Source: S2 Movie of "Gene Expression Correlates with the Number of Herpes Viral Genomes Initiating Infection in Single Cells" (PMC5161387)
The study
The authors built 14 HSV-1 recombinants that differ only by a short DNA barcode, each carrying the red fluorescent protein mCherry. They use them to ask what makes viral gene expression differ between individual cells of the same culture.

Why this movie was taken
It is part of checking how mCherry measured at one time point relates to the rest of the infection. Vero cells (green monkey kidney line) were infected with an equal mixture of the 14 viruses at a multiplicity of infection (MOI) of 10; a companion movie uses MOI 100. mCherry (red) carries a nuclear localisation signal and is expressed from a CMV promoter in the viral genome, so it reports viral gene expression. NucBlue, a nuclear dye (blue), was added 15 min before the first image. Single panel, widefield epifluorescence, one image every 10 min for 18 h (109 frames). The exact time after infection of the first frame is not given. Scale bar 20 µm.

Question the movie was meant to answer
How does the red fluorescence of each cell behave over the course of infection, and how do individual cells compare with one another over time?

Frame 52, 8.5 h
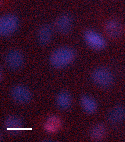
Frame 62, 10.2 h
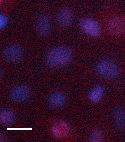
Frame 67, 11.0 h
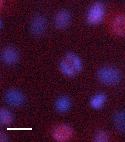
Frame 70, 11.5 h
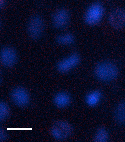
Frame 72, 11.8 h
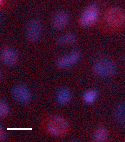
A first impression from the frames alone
An mCherry-expressing infected cell splits its DNA with unusual geometry: ring, open C-shaped arc, then two unequal masses at the ends of the arc. Seen: the nucleus narrows (10.7 h), becomes a patchy ring with a dim centre (11.0 h), opens into one curved band about 25 µm long (11.2 h) and is two unequal, non-parallel bodies by 11.3-11.5 h. No straight metaphase plate is sampled. The masses separate along the long axis of the arc, where ordinary anaphase moves sisters perpendicular to the plate. Inference: the arc could be two chromosome sets still hinged by unsegregated chromatin, a broken ring, or a normal plate that rotated between 10 min frames. Established: cells expressing viral ICP0 before mitosis can divide prematurely without segregating chromosomes (PMC3447814). A live view of this in a cell already making viral reporter would be informative, but n=1.

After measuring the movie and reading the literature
Lopsided, incomplete-looking division of one HSV-1-infected cell
In one of one dividing cells seen, a weakly reporter-positive herpes-infected monkey cell condensed its DNA into a ring and a curved band, split it about one third to two thirds, and the two parts later came back together into a single lopsided outline.

What cannot be settled comes first. This is one cell, the only mitosis found in this movie, with none in S1. There is no uninfected movie and no spindle, membrane or ICP0 label, so neither pole number nor a viral cause can be tested.

The event itself is real. The large central nucleus condenses at 10.7 h, becomes a lobed clump, then a patchy ring at 11.0 h and an open C at 11.2 h, and is two bodies by 11.3 h, while neighbours stay unchanged. The red dropout at frame 70 affects only red.

Two measurements add to the first reading. The smaller body holds 30-32.5% of the DNA signal in frames 69-73 under nine segmentation settings. The same method gives an SD of 0.006 for the share between two undivided nuclei, and total signal holds at 0.69-0.71 of reference from ring to separation. Against a neat 1:2, the share is 32-36% in frames 74-77, and the total was higher, up to 0.80, before mitosis. Second, the gap between the bodies disappears: deep at frame 73, nearly gone by 79-84, absent at 88-109. They end as one dim, lopsided outline; overlap could imitate this.

The sequence fits a tripolar mitosis in which two sets stay together and cytokinesis then fails, filmed in that order in chrysotile-treated human cells. I put this at about half. The larger body looked two-lobed in only one of four profiled frames and three separate bodies were never seen, so unequal bipolar anaphase remains a serious rival.

Is it viral? The cell's red signal rose from about 2-4 to 9-10 units before division, which is not blue bleed-through, but it was a weak expresser. The described ICP0 effects are stalling, division without segregation or failure to align chromosomes. Here condensation to separation took about 40 minutes and DNA did partition, so those accounts are not favoured, though not excluded. Dye-plus-light damage and spontaneous error remain open.

The source paper prints this cell, unmarked, in S3 Fig A: two bodies at 12 hpi and the single outline at 16 hpi. The passages read do not mention it. Division after reporter onset, usually ending further reporter production, is already reported. Our cell agrees, but an undivided neighbour also faded.

Verdict: a confirmed, measured abnormal mitosis in one cell; a new example of a known kind, cause untested. H2B and tubulin filmed every 1-2 min in mock, wild-type and ICP0-null infections, with and without dye, would decide.

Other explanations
1) Bipolar anaphase with strong mis-segregation, about 25%: explains the unequal share and two bodies with no three-body stage; less natural for the bent large mass. 
2) Normal equal bipolar anaphase tilted or rotated between frames, about 12%: could explain ring and arc, and one dim daughter; against it, integrated shares are unequal in 9 of 9 frames and at all settings, but out-of-focus loss was not independently excluded.
3) ICP0-driven stall then division without chromosome segregation (PMC3447814 text), about 10% as stated: reporter came on hours earlier; against it, narrowing to two bodies took about 40 min (f65-69) and DNA did partition. ICP0 not measured. 
4) Display, drift or overlap artefact, about 3%: neighbours unchanged through f65-70. 
Cause, separate from geometry: light damage with the Hoechst-type dye, spontaneous multipolar division in Vero, or infection; none tested.

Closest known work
PMC5676043 (opened), nearest in virus and method: HSV-1 reporter live imaging; 14% of infected cells divided after reporter onset, and 70% of dividers made no more reporter. Same: a reporter-positive cell divides with no later rise. Left over here: division geometry and DNA share, not described in the passages read.
PMC3447814 (opened): ICP0 expressed before mitosis gives a stall and premature division without segregation. Differs: here DNA partitions unequally.
PMC2882321 (opened): ICP0 dismantles microtubules; condensed chromosomes fail to align. Differs: no 1:2 split in passages read.
PMC4891019 (opened), nearest in sequence, no virus: multipolar telophase gives 3 cells, 2 fuse, cytokinesis fails, one multinucleated cell. Differs in cell type and cause.
PMC112980: not openly available, unread. PMC3208627 and PMC10620154: search openings only.

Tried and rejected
Search for a second mitosis as a normal-division control in S1 and S2: none. Plain thresholding merged the upper body with a neighbour; watershed used instead. First normalisation to three reference nuclei failed because one merged with a neighbour; repeated with the two sound ones. Pre-mitotic DNA was about 2x the median nucleus in most of f40-63, which fits G2 or tetraploid G1, so it does not show polyploidy. The reporter drop after division is not specific: an undivided neighbour fell from 6.7 to 1.9. A chromatin bridge at f70-73 (minimum 16-17 above background) may be blur. The two-lobed profile of the larger mass did not persist after f69. Total DNA fell from 0.71-0.80 to about 0.70 of reference around mitosis.

